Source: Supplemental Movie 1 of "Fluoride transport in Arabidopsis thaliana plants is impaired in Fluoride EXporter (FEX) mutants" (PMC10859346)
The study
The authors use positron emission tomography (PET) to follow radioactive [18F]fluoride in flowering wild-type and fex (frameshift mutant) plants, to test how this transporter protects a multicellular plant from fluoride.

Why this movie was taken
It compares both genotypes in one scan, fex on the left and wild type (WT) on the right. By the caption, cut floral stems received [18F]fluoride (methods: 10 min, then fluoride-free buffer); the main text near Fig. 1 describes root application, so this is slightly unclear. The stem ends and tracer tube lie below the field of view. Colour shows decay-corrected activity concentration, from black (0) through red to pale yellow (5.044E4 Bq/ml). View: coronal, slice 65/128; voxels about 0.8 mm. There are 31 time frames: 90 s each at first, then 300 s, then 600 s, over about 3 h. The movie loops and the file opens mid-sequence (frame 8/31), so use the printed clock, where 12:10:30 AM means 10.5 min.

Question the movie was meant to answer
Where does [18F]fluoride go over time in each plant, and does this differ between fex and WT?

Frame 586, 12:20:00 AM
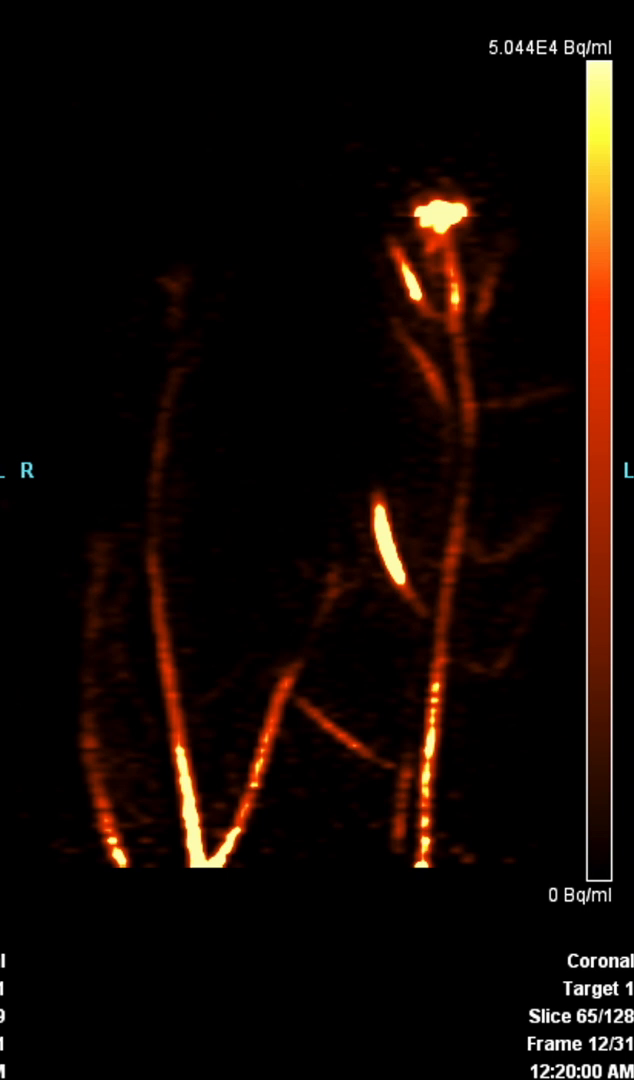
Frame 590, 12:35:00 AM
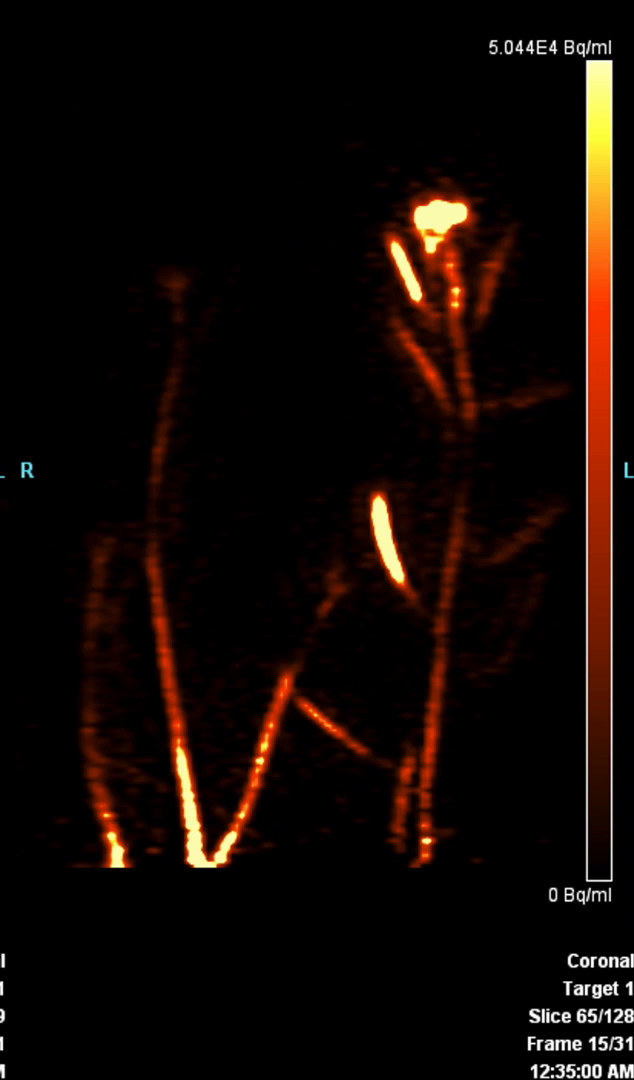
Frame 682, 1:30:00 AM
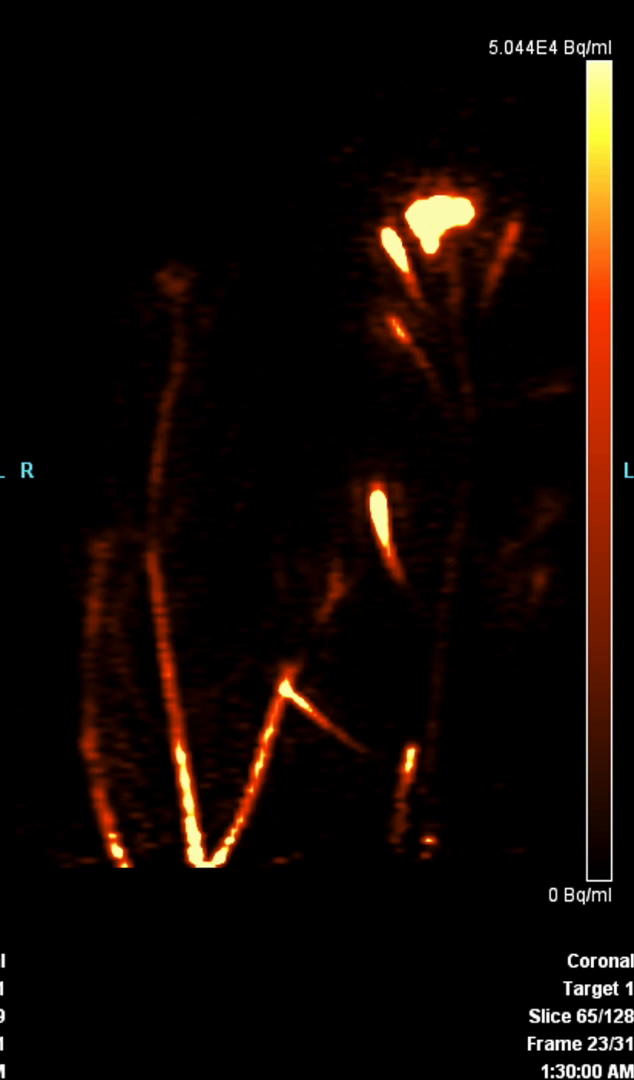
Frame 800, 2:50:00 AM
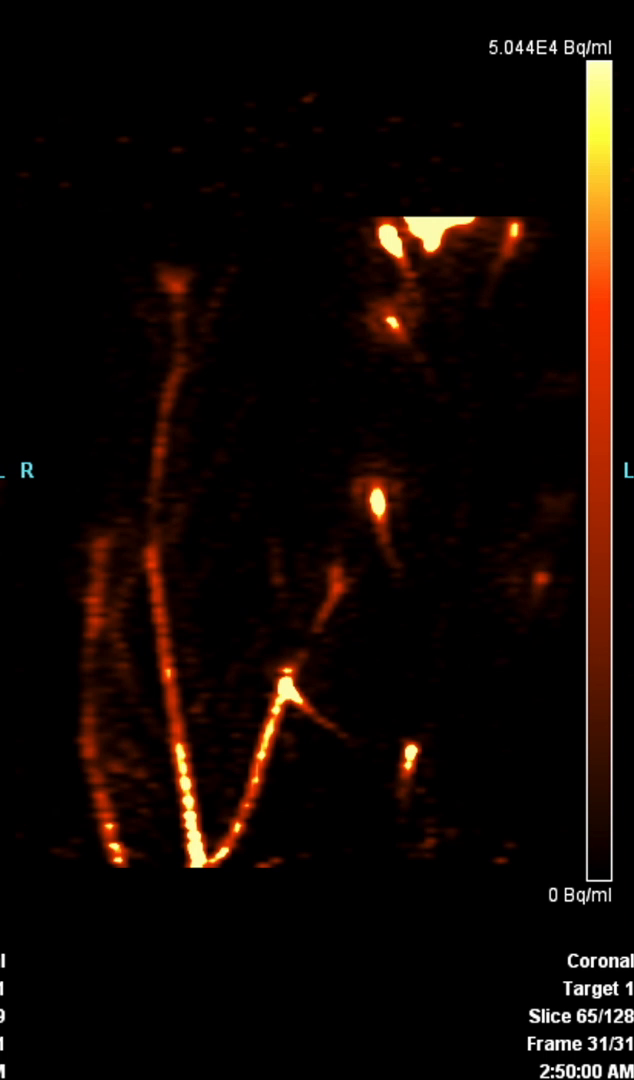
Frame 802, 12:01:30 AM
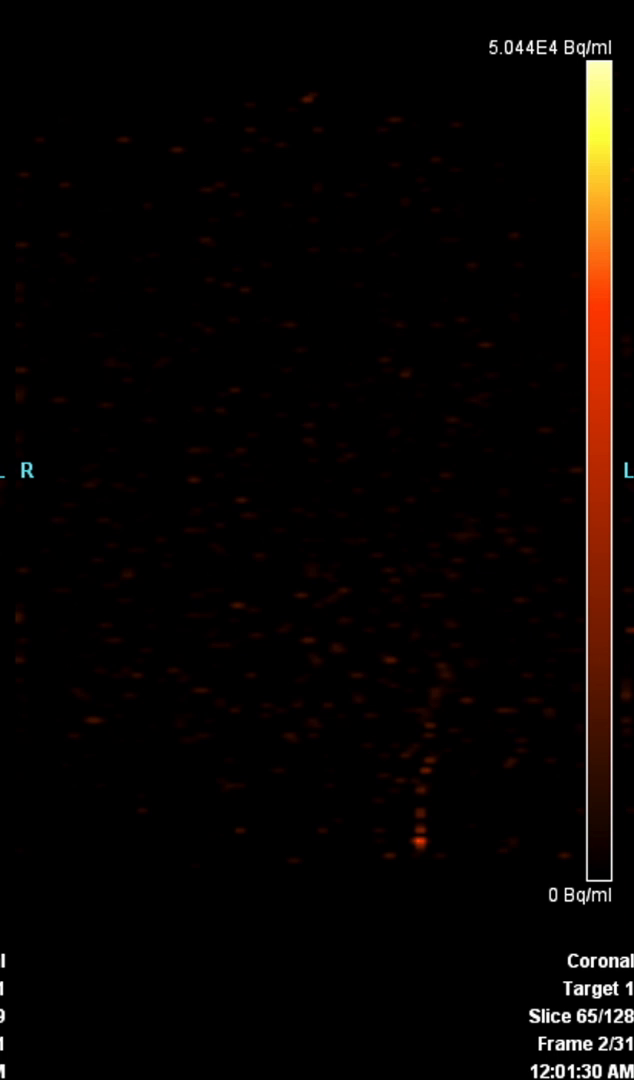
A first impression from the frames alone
The fex stem gradient looks frozen in place rather than slowly moving upward. Seen: the tallest fex stem sets up a steep base-to-tip fade by about 12-20 min. It keeps nearly the same profile to 170 min: the saturated zone keeps its upper limit and only thins and breaks into beads, the stretch above holds steady, and the faint tip gains. Established: a pulse that is merely delayed, by slow sap or by fast reversible uptake, should drift upward and spread under tracer-free sap. Inference: a near-fixed profile fits strong trapping (cells without FEX, or wall binding) or nearly stopped flow better than plain slow flow. The tip gain argues against a complete stop. An unlisted alternative is air entering the cut xylem when the stems were moved from tracer to buffer near 10 min, which could strand tracer whatever the genotype. Scale saturation and the thin slice could hide some movement.

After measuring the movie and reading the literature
Fluoride stays low in mutant stems while tops gain
In a plant lacking the fluoride exporter, most fluoride stays in the lower stem for three hours while the upper stem slowly gains more, a pattern the authors already report and plot.

No flow tracer and no unclipped data are available here, so cause cannot be tested from the movie. What can be tested is whether the tallest fex stem is frozen. It is not, although its lower part nearly is.

I inverted the colour bar at 28 time points and measured activity along the stem. The saturated zone keeps its upper edge near 20 mm throughout and thins, and 3 of 3 bands below 30 mm change by at most -0.0005 per minute. The same measurement shows washout in 9 of 9 bands of the WT stem, at -0.011 to -0.027 per minute. But 5 of 5 fex bands above 40 mm rise, about 1.5-fold to 2.5-fold. Off-stem background also rises; subtracting it leaves all five positive. The steady 20 mm edge is partly a display effect, because the summed neighbouring slice saturates much higher.

Two measurements went against my first reading. Visible gain exceeds visible loss in 3 of 3 fex axes, including the left stem where only 6% of rows are clipped. The upper gain may therefore be tracer still arriving from below the view, so it cannot tell slow release from permanent trapping. The bead spacing fits voxel sampling on the main stem but not on the side branch.

The best-supported account is that stems without FEX retain fluoride that WT stems clear, with some delivery continuing. The movie shows this for one plant of each genotype. The wider claim rests on the paper: near-zero clearance in 8 of 8 fex trials against loss in 8 of 8 WT trials, washout in 4 of 4 rescued replicates, and similar initial velocities. High NaF slows clearance in WT, though the four trials vary. Air entry at the recut would have to recur in every fex scan and spare WT and rescued plants. Whether fluoride sits in cells or walls is untested; rescue YFP in the stem is strongest in the outer green tissue.

All this is already in the source paper: 'remained stationary', 'remained constant in lower portions' and 'increased slowly at higher positions', 'did slowly move up the mutant stem', unclipped curves at nine heights, and rate against height in eight fex scans, two of them weak. The nearest independent work opened models free and trapped [18F]fluoride in wild-type Brassica. Only a fitted release rate would be new, and I have none.

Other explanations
1. Irreversible trapping plus continued feed of free tracer from below the view. Not separate from the main claim on retention; against slow release it is about even. For: gain exceeds visible loss in 3 of 3 axes. Against: small base loss in 3 of 3 axes, though clipping limits this.
2. Flow stopped in this stem after the solution change, for example by air, about 5% as main cause. For: no flow tracer; methods allow recutting near 10 min. Against: upper gain continues from 90 to 180 min; 8 of 8 plotted fex scans retain; 8 of 8 WT scans clear and 4 of 4 rescued. Whether this scan used roots or cut stem is unclear in the paper.
3. Lower transpiration in fex, about 5%. Against: similar porometry (S4) and similar initial velocity. Porometry was on soil-grown plants, not during the scan.
4. Clipping and one slice. They contribute to the fixed 20 mm edge but not to retention: unclipped ROI curves in Fig 2b show it.
5. Wall binding independent of FEX. Cannot alone explain WT washout and rescue; may add to retention.
6. Rising background under decay correction. Tested; reduces the upper slopes only slightly.

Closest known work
PMC10859346 (source, opened): same phenomenon, same scan, unclipped curves, replicates, rescue and the same reading. Nothing in the observation is left as new.
PMC4359769 (Converse 2015, opened at passages): nearest independent paper. [18F]fluoride PET in 3 Brassica stems fitted with free and irreversibly trapped compartments; 2.2 cm/min, trapping 1.5% per min, trapping suggested in the apoplast. Same tracer and fixed-residue idea; differs in wild-type plants, washout and no exporter mutant.
What is left as new after both: only a fitted retention or release rate for fex stems, which I did not obtain.
PMC13154432 (not opened, search only): 11C phloem modelling in Arabidopsis. PMC5417652 (not opened, search only): FEX as a channel.

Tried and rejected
Fully frozen profile: rejected, 5 of 5 upper bands rise, also after background subtraction. My earlier statement that upward creep favours slow release over irreversible trapping: withdrawn after the mass balance. Background inflation as the cause of the rise: rejected. Beads as biology: not supported, but the sampling explanation failed on the right branch; the first period search was range-limited and repeated. The flower cut off near frame 799 is a partial screen refresh. Five searches found no independent report of stem retention in fex.

